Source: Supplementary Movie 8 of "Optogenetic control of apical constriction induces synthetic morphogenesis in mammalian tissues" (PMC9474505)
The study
The authors built OptoShroom3, a two-part, blue-light-controlled version of Shroom3, designed to control apical constriction in mammalian epithelia. They test it in MDCK (dog kidney epithelial) cell sheets and in neural organoids.

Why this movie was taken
To test light on only part of a cell sheet. MDCK cells stably expressing OptoShroom3 form colonies on a soft bed of acetic-acid-treated matrigel; elongated colonies were chosen. Green is GFP-NShroom3-iLID, the part of the tool that sits at apical junctions. White outlines mark the areas stimulated with 488 nm light. Confocal imaging. Five samples are shown in all; the last frame has three side by side, each with a large view from above and, below it, a strip that appears to be a side (x-z) view. Scale bars 100 µm. A clock in hours is printed (26 h in the last frame); the frame interval and illumination cycle are not stated for this movie.

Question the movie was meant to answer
What, if anything, happens to the shape and position of the colony inside the outlined area, compared with the rest of it?

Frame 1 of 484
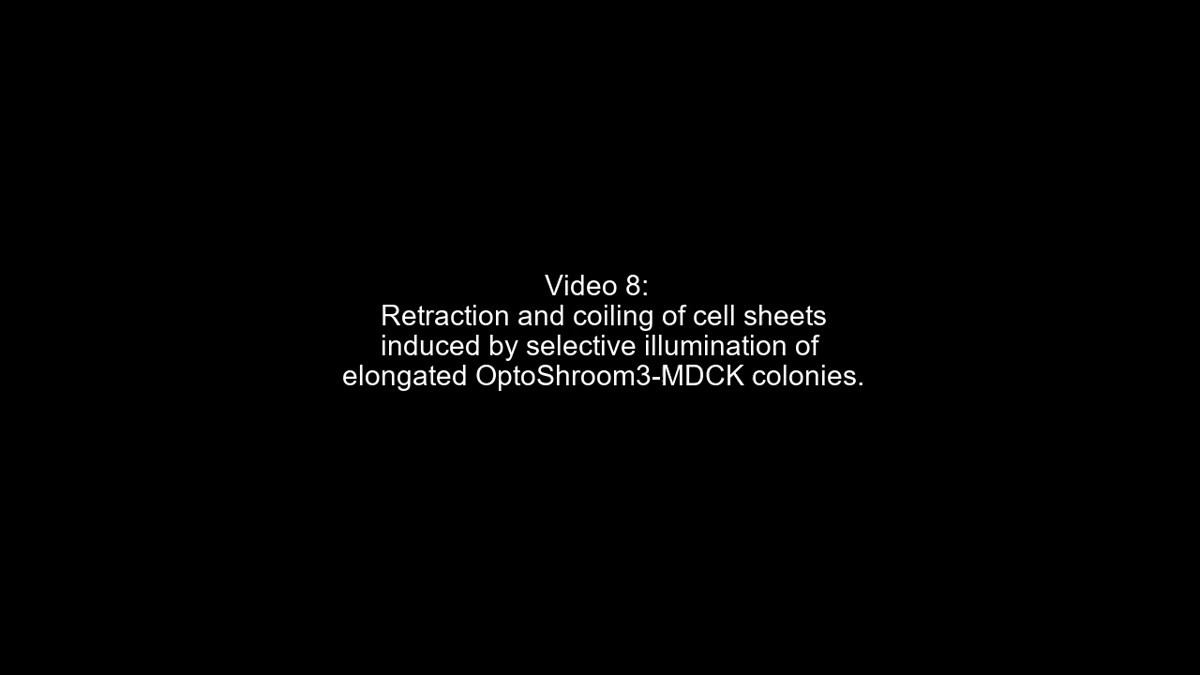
MDCK cells form a polarized epithelium, with each cell tied to its neighbours by a belt of actin and myosin at the apical junctions and held to the matrigel at its base. In normal development, Shroom3 binds apical actin and recruits Rho kinase, which activates myosin so that the apex tightens and the sheet can bend. OptoShroom3 splits that job in two. The NShroom3-iLID half, tagged with GFP, sits at the junctions, and blue light should open iLID so that it captures the partner half, which carries the Rho kinase-binding region; in other iLID tools this binding reverses within minutes in the dark.

The experiment asks what one contracting patch does to an elongated colony. Junctions would pass its tension to unlit neighbours, while adhesion to the bed resists. A soft bed probably lets the sheet pull inward or curl, since shortening the apex but not the base favours bending toward the apical side. Cell migration or detachment could also move an edge, so the unlit part of each colony is the key comparison.

No cells are visible yet, so their starting state cannot be judged. The title card names retraction and coiling, which is the authors' conclusion and still has to be tested against the colonies.

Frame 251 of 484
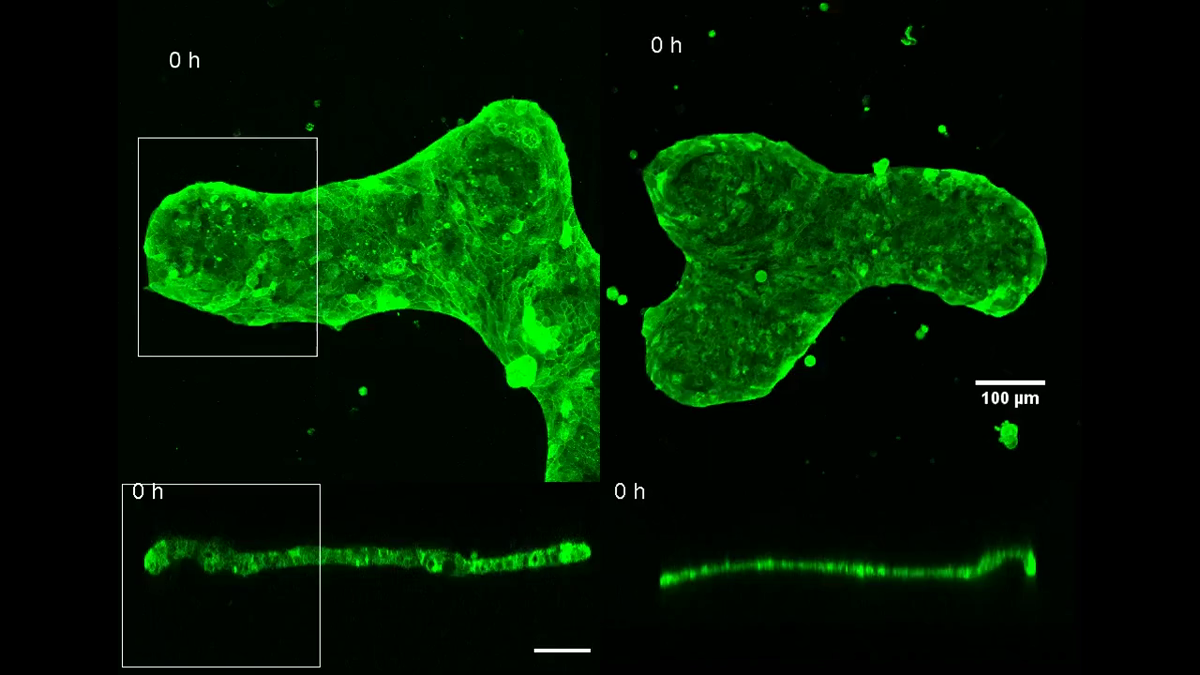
At the printed 0 h, both colonies are continuous epithelial sheets with smooth, inward-curving flanks between their lobes. This shape suggests that the margin is already under tension, probably from ordinary actomyosin balanced by adhesion to the matrigel. NShroom3-iLID outlines many cells as a junctional mesh, which places it where a recruited partner could drive contraction. Expression varies from cell to cell, so the response may too.

In side view the sheets are thin and nearly flat, but not perfectly so: the tip inside the outline arches slightly, and one end of the second colony steps upward and then turns down at its edge. Some edge lifting therefore precedes the timed response, and only further change should be credited to light. No area is marked on the second colony yet, so at this time it can serve only as its own baseline. Imaging GFP may itself activate iLID, so unlit regions may not be fully dark; in the study's whole-colony recording, however, the colony labelled control stays flat for 24 h, so GFP imaging alone is probably not enough to fold a sheet. No retraction or coiling can be judged from this starting state.

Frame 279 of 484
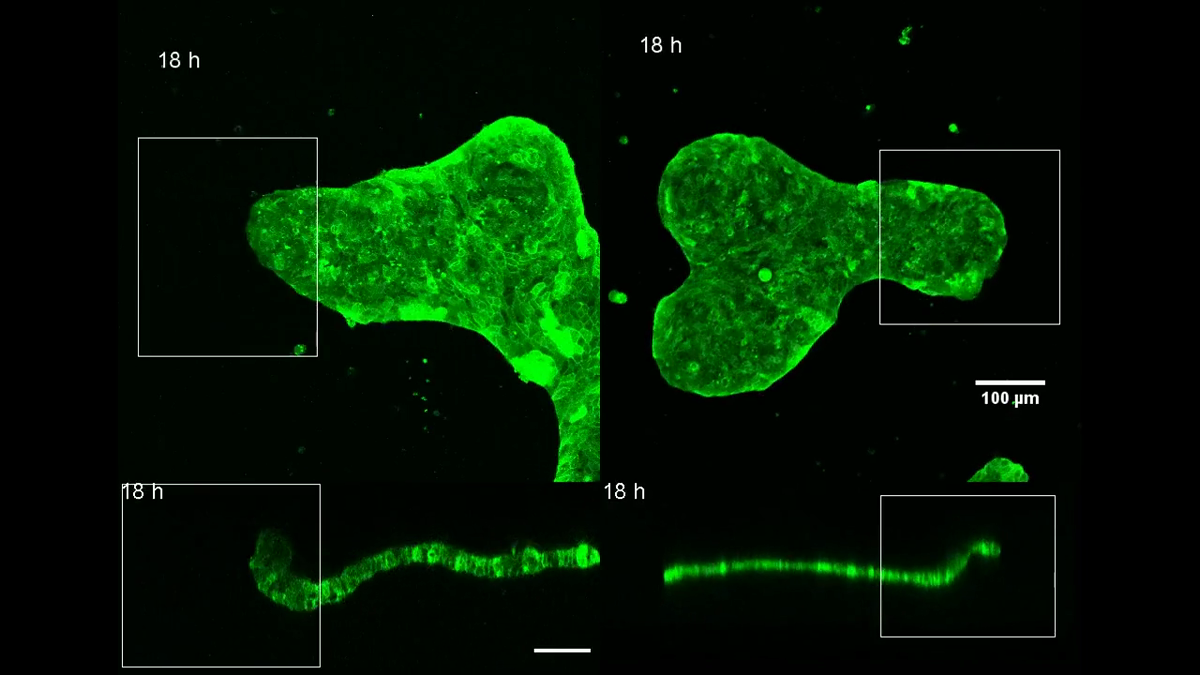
The lit tips are pulling back and lifting, as expected if recruited Rho kinase shortens apices while the bases resist. In the first colony the outlined end withdraws slowly for about 6 h, then faster, ending about 180 µm from its starting edge by 18 h if its bar is 100 µm. Its side view turns from a slight arch into an upturned hook, so part of the shortening seen from above is folding rather than loss of tissue.

The second colony stays put through 4 h, when its outline first appears. By 18 h its lit end has drawn in by roughly 55 µm, and the edge, which first turned down, has nearly levelled out on a raised shoulder of sheet. It is therefore a lit sample with its own unlit baseline, and it lifts without coiling.

Unlit lobes shift far less, though the first sheet's unlit stretch becomes wavy, suggesting transmitted force. Motion over hours probably reflects gradual peeling or yielding of the soft matrigel. Migration could contribute, but does not readily explain the hook.

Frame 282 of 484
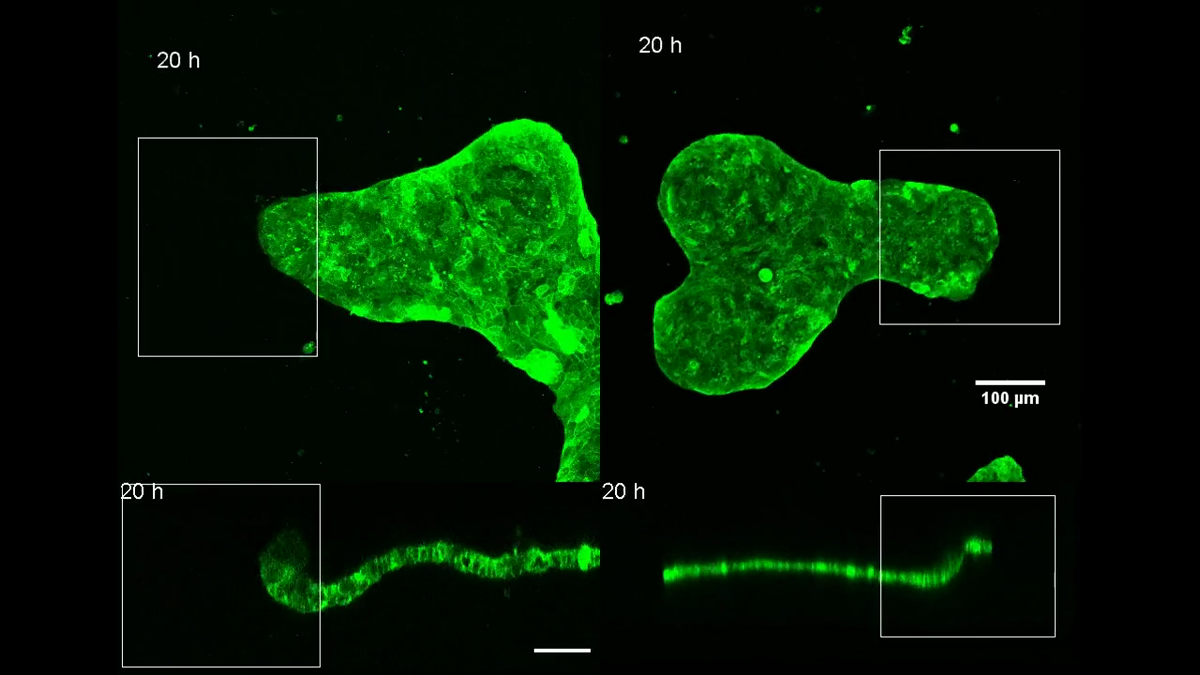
The lit ends continue to fold and withdraw, with no sign of relaxing, so sustained myosin contraction probably still outweighs adhesion to the bed. Between 18 and 20 h the first colony's hook closes further, with its edge curling back over the apical side, and its tip retreats by about 20 µm. The second colony's tip draws in by roughly 11 µm and its raised edge stands on a steeper stretch of sheet, while its unlit lobes shift only 1–3 µm. That colony gives the cleaner evidence for a local response.

In the first colony, the unlit lobe also shifts about 8 µm away from the lit end, while some nearby debris stays in place. A tip pulling on the lobe would draw it toward the lit end, so tension in the rest of the sheet is probably carrying the weakly held end along. Tip travel therefore somewhat overstates local contraction here, and the curl is the better readout. Because the outline is fixed, retraction also carries cells out of it, and these should lose recruitment if no other light reaches them.

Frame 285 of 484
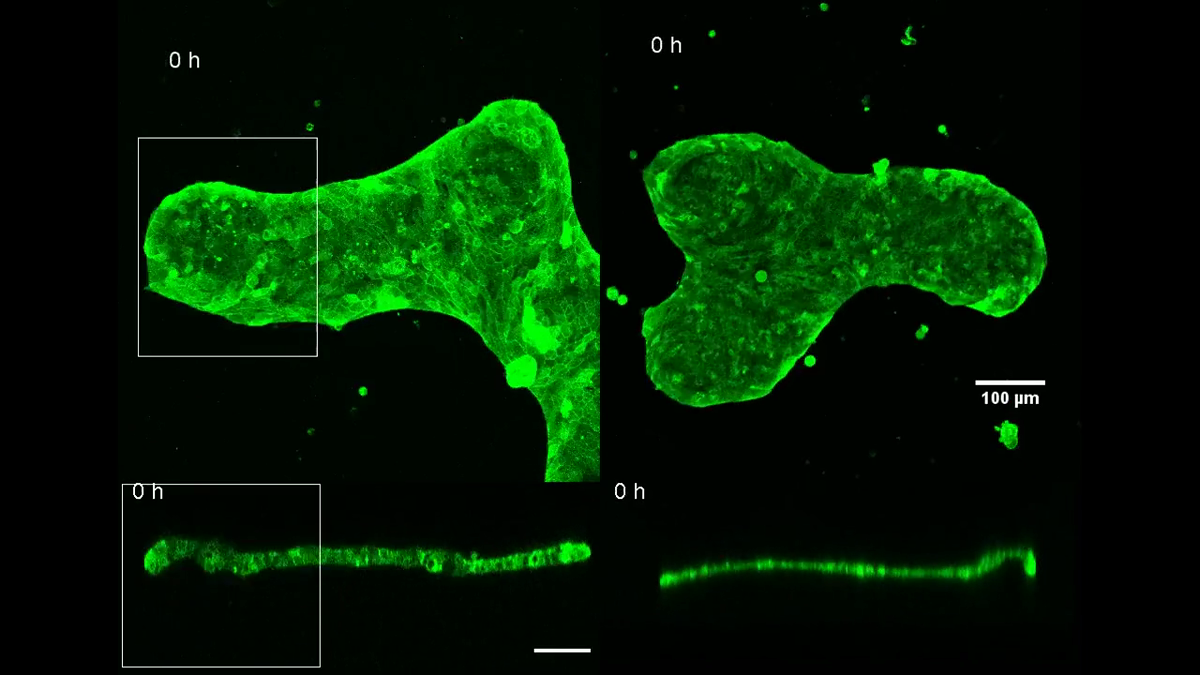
The colonies have not relaxed. The clock returns to 0 h because the recording starts again, so the apparent re-extension says nothing about whether OptoShroom3 contraction reverses in the dark. Quick re-flattening would in any case be unexpected: in the study's whole-colony recording on bead-labelled matrigel, the sheet stays folded for 12 h after stimulation ends.

The restart does put the starting and 20 h states side by side. The first colony's lit tip loses roughly 200 µm of reach, taking its bar as 100 µm, and turns from a shallow arch into a hook. The second loses about 70 µm, and its edge goes from turned down to raised. The second colony's unlit lobes also draw in, but only by about 15–25 µm. That smaller movement probably reflects ordinary margin tension, transmitted pull or weak activation by imaging light; these frames cannot separate them.

Both lit tips already stepped or arched upward at 0 h, so a weakly held edge may have eased lifting. The first tip's later hook goes well beyond that baseline, which fits added apical contraction.

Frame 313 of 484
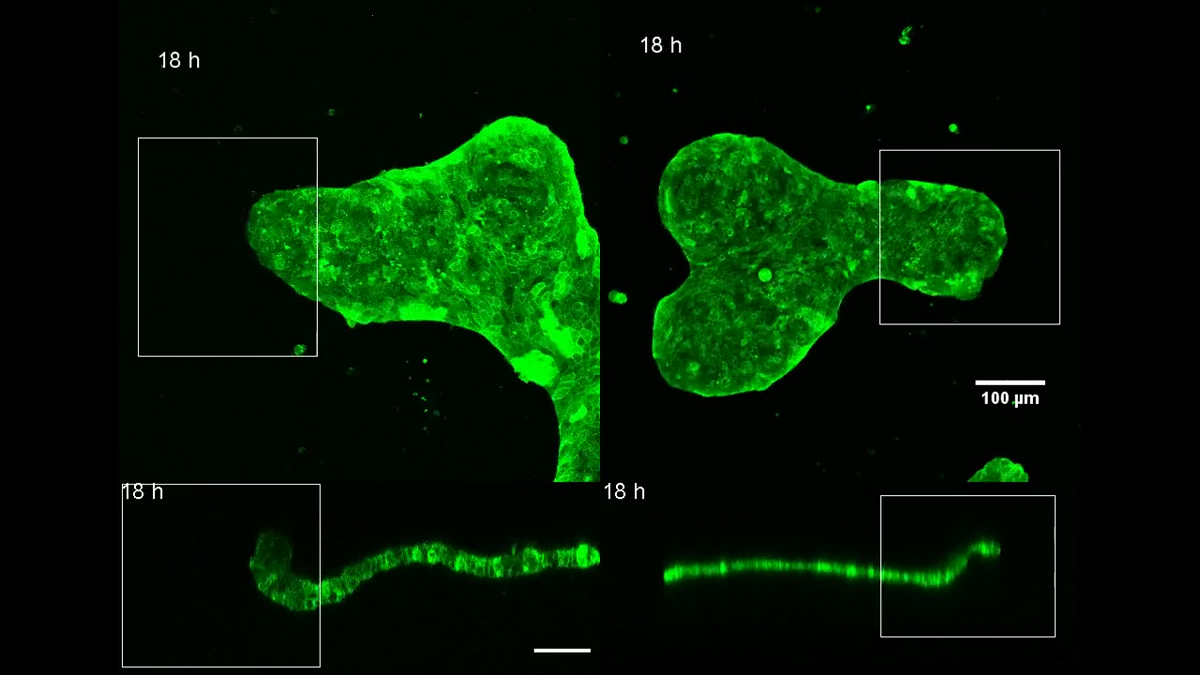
This replay covers the same two colonies, so it adds timing rather than independent evidence. The first lit tip builds up its response slowly: it averages roughly 5 µm per hour until 8 h, about 17 between 8 and 14 h, then slows to around 10. In another iLID tool, half of the recruitment takes about 5 s [PMC10393062], so the delay probably reflects matrigel yielding or adhesions peeling rather than slow Rho kinase recruitment. Yielding is plausible, because in the study's bead-labelled recording the beads rise with the folding edge. The fastest retraction coincides with the shallow arch becoming an upturned hook.

The sheet behind that hook also sinks well below its original plane. The unlit stretch beside it looks like a hump, but it rises only slightly, by about a tenth as much as its neighbour sinks. A contracting apex should apply this kind of bending moment, lifting the edge while pressing the hinge into the soft bed; simple crawling would not readily do so.

The second tip does not move until 4 h, then retracts roughly 4 µm per hour once its outline is present, raising its edge without a clear hump.

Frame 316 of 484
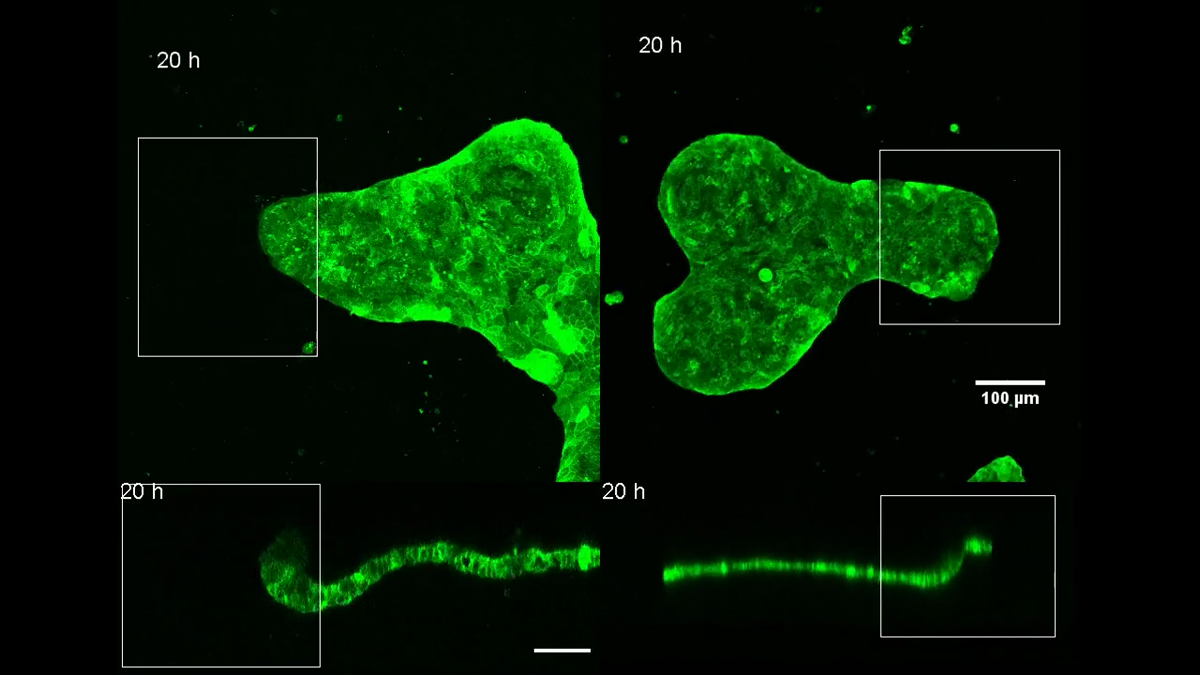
The second colony shows local contraction most clearly, because its lit tip draws in by roughly 11 µm while its unlit lobes hold almost still. Its raised edge also stands on a steeper, almost vertical stretch of sheet. Apical tension at that end is probably still winning slowly against adhesion.

In the first colony the movement falls off with distance from the light. The tip retreats by about 20 µm, cells just beyond the outline by roughly 15, the middle of the unlit stretch by about 10, and the far lobe and lower arm by only 5–8. A drifting sheet would move equally everywhere, so the tissue is shortening along its length, in unlit cells as well as lit ones. The unlit part is probably drawn in by tension transmitted from the tip or by its own margin tension. The hook also closes, with its free edge leaning further over the apical side, which translation alone would not produce.

This interval is a replay, so it is not independent confirmation.

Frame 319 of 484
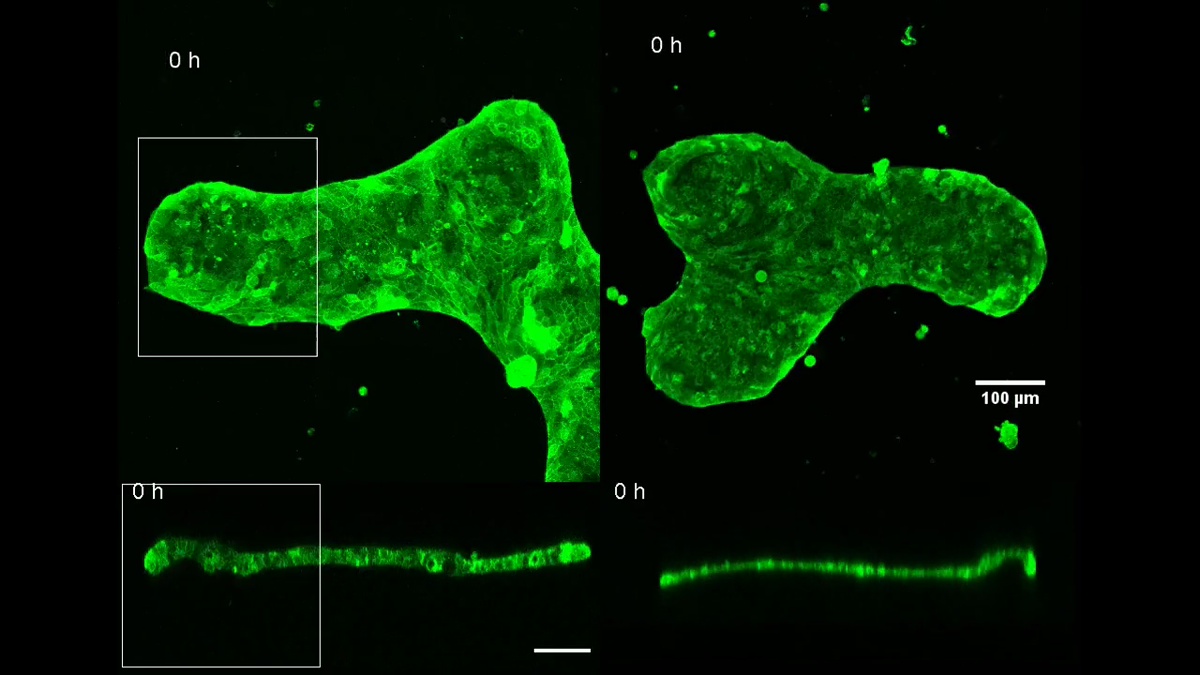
The colonies did not recover: the clock returns to 0 h because the same recording starts again, so this adds no independent evidence and no test of dark reversal.

Comparing the two states shows that the lit ends shrink in width as well as length. By 20 h the first tip has tapered from a broad lobe to a narrow cone, and the second has narrowed by roughly a fifth. Apical contraction acting in all directions would probably cup the end and draw in its flanks, though edge-on folding also narrows a sheet seen from above.

The first colony's unlit lobe and bright patch move about a fifth as far as its tip, so bodily dragging explains only a minority of its roughly 200 µm of retraction. The lit end loses about a third of its projected length, partly by folding. The unlit stretch between outline and lobe also shortens, by roughly a sixth, so contraction is strongest in the light but does not stop at its edge.

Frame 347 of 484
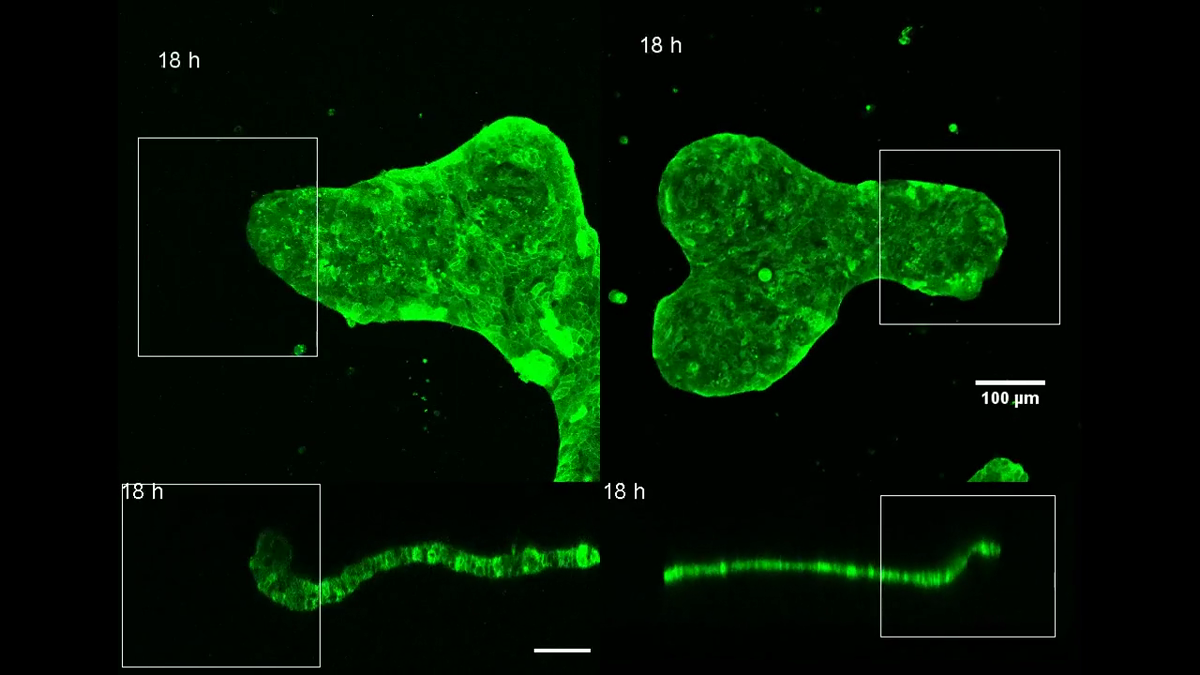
The two lit ends contract and fold again because this is a third showing of the same recording, so it refines the order of events without adding independent evidence.

The second colony supplies its own before-and-after test: its tip stays put and its edge turned down through 4 h, when the outline first appears. It then withdraws at about 3–6 µm per hour, reaching roughly 55 µm by 18 h, as its edge levels out and rises. That timing favours a light-triggered change over steady prior drift, though slow spontaneous retraction could also start late.

In the first colony, the sheet behind the tip begins to dip between 6 and 8 h, just as the tip speeds up, and before the hook opens upward; retraction is fastest from 8 to 14 h. Bending therefore seems to begin before the fastest withdrawal, perhaps as contracting apices lever up the edge. The curled sheet remains continuous and looks somewhat thicker, consistent with apically constricting cells becoming taller, although oblique slicing through the bend could exaggerate this.

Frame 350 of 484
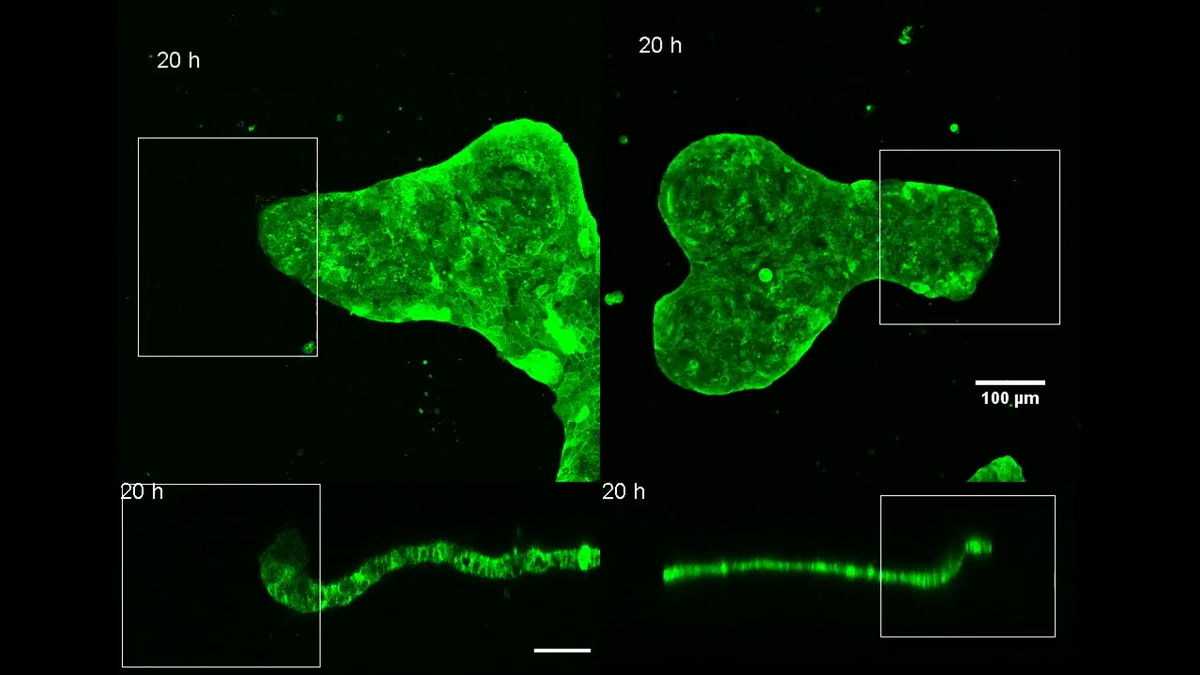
The lit ends are still tightening rather than relaxing, but this is the same 18–20 h interval shown again, so it adds detail and no new support.

In the first colony, the bed seems to move with the tissue. Two specks beside the lit arm, clear of the sheet, travel about 16–18 µm in the direction of retraction, almost as far as the tip, while specks further along the unlit flank stay fixed. If those specks sit on the matrigel, the contracting end is pulling its soft bed inward rather than simply sliding over it. The unlit lobe moves less than half as far as the tip and the lower arm about a third. The hook's free edge travels further over the apical side than its base does, so local bending continues on top of this drag.

Withdrawal leaves progressively less of that colony inside the fixed outline, so contraction may eventually limit itself by removing cells from the light. The second colony keeps most of its lit arm inside, and its tip still draws in by about 11 µm while the unlit lobes hold.

